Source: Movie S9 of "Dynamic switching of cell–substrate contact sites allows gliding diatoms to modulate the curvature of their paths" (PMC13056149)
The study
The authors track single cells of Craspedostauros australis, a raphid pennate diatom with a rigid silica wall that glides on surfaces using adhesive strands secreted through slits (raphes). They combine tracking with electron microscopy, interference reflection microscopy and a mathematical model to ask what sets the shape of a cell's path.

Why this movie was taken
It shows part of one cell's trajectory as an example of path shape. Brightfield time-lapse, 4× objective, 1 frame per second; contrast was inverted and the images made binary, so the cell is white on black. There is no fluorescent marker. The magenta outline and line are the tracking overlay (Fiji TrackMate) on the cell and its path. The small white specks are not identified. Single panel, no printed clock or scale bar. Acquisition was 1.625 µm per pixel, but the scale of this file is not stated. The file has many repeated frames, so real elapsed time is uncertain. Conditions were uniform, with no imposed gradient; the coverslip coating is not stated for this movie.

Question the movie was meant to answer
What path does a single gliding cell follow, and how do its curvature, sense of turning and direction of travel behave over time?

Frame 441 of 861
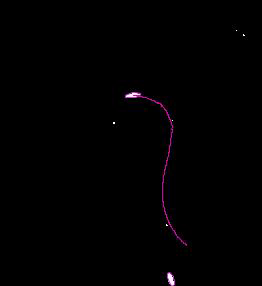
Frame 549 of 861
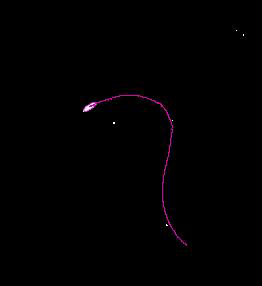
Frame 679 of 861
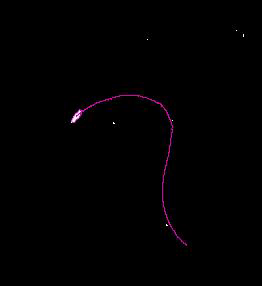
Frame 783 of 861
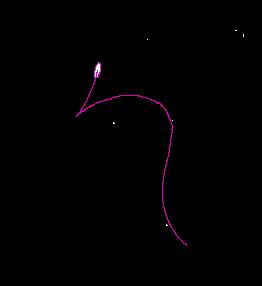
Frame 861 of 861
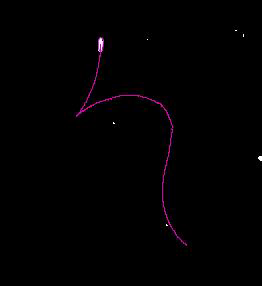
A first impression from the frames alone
The cell reverses but keeps rotating the same way, so it leaves its own arc instead of retracing it. Frames: the cell rotates counterclockwise while creeping forward, stalls, then glides off with the former trailing pole leading and no body turn-around. Its axis goes on rotating counterclockwise, by roughly 35 degrees more by the end. The turn centre therefore jumps to the opposite flank and the path forms a cusp. Inference: a rigid cell running back along the same gripping stretch of curved raphe should retrace its arc and rotate clockwise. Keeping the rotation sense instead suggests that the effective grip moved, for example from one raphe branch to the other so that the new front half drives. If the valve face has two-fold rotational symmetry, front-half contact would give the same rotation sense whichever pole leads. This is one reversal, with contact unseen.

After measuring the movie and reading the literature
Backing diatom keeps rotating the same way
In one movie, one gliding diatom stopped and backed away while its body, after a brief partial backtrack, went on turning counterclockwise, so it left its old curve; the authors already describe this in the movie's legend as rare.

What decides the mechanism, contact imaging across this cusp, is not available, and my contact measurement in Movie S8 failed. The cause is therefore untested. The path itself is clear, but it is one reversal of one cell.

A raphid diatom is rigid and can glide either end first. If it reverses its motor along the same stretch of raphe, it should back along its own arc and rotate the opposite way. In Movie S9 it does not. Just before the stall the axis turns counterclockwise at 1.24 deg per pixel of path; afterwards the former rear pole leads and the axis turns counterclockwise at 0.46 deg per pixel, 31 deg in total. The turn centre moves to the other flank, and the cell ends 54 pixels, about 3.5 cell lengths, from its old arc. Two details were missed: the first 10 or so pixels of backing show a small clockwise turn of 4-5 deg, and the cell had already changed turning sense without reversing.

The proposed mechanism needs a valve with two-fold rotational symmetry. The six traced raphes shown by the authors look mirror-symmetric by eye. In an ideal mirror-symmetric raphe, keeping the grip or swapping to the matching stretch of the other branch both flip rotation (inference). A kept sense then suggests a contact that steers the other way. The no-slip point lies towards the old front pole before and after, at -6.8 and -7.7 pixels. This is weak: a 3 deg axis bias could put the later value at -1.0, one window falls outside the cell, and the first arc gave -1.7.

In Movie S1, 17 of 26 filtered events on 18 tracks flip and 9 keep the sense; about 4 of those 9 look credible by eye, and the flips were not individually cleared. The filter may favour flips. In Movie S2, two flip, one neighbour keeps the sense and one could not be scored. Kept rotation is a minority in these two movies, which speaks against front-half driving as the rule.

The finding is already in the source. The legend of this movie says that on reversal the curvature continues counterclockwise, and that this is rare. The Discussion names fixed-segment reversal and branch switching for the common case, and segment shifting for sigmoid paths. The nearest other paper opened, PMC11962607, models reversal as flipping rotation. What is left is a rough count and a geometric remark. Contact imaging of such cusps would settle where the grip lies.

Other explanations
1) Reader's version, grip jumps to the new leading branch of a two-fold-symmetric raphe, about 10%: against it, the 6 raphes shown look mirror-symmetric, slip is at the old front pole (weak), and 17 of 26 S1 events flip. Not excluded. 2) Switch between non-matching stretches or between one- and two-branch contact, about 20%: the paper says one-to-two-branch switches often accompany reversals, and the radius change 37 to 124 px fits; no contact data here. 3) Rolling onto another flank or valve, about 10%: width unchanged (5.08 vs 5.04-5.08 px), but a binary blob of this size could miss it. 4) External drag or surface patch, about 5%: a steady arc over 73 px argues against. 5) Tracking or repeated-frame artefact, below 1%: axis and path agree and separation reaches 3.5 cell lengths. About 10% is left for causes not listed.

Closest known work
PMC13056149 (source, opened, large parts read): reports this very event as rare; no count found. PMC11962607 (opened, passages): five other diatoms; reversals are polarity switches with a continuous body angle, and the Glide model makes rotation proportional to polarity, so reversal flips rotation, the common case; kept rotation is not singled out in the passages read. PMC12956854 (abstract only): gliding cyanobacterial filaments preserve curvature at first after reversal; similar in form, flexible filament, different mechanism. PMC11420354 (abstract only): myosins and quasi-instant reversals in the same species. Left as new: only a rough minority count and the geometric remark that both named mechanisms give flips in an ideal mirror-symmetric raphe.

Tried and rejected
Movie S1 linking beyond frame 220 was not used because bright track lines gave false detections. The first S1 tally (14 of 41 kept) had duplicates from paused cells and linking errors (27); replaced by a de-duplicated, colour-checked set (28, 34). That filter is not neutral: it asks for a narrow cusp (<35 deg) and radius >12 px, which may favour flips, and it dropped two kept-rotation events (#11, #22) and four flips. Movie S8 contact-versus-reversal measurement failed: segmentation lost the cell after about 100 s (37). S7 frames show one-branch pivoting then two-branch gliding; no reversal measured (30). Width and area as a sign of rolling: no change (29). The Navicula trajectory search gave nothing closer (38).

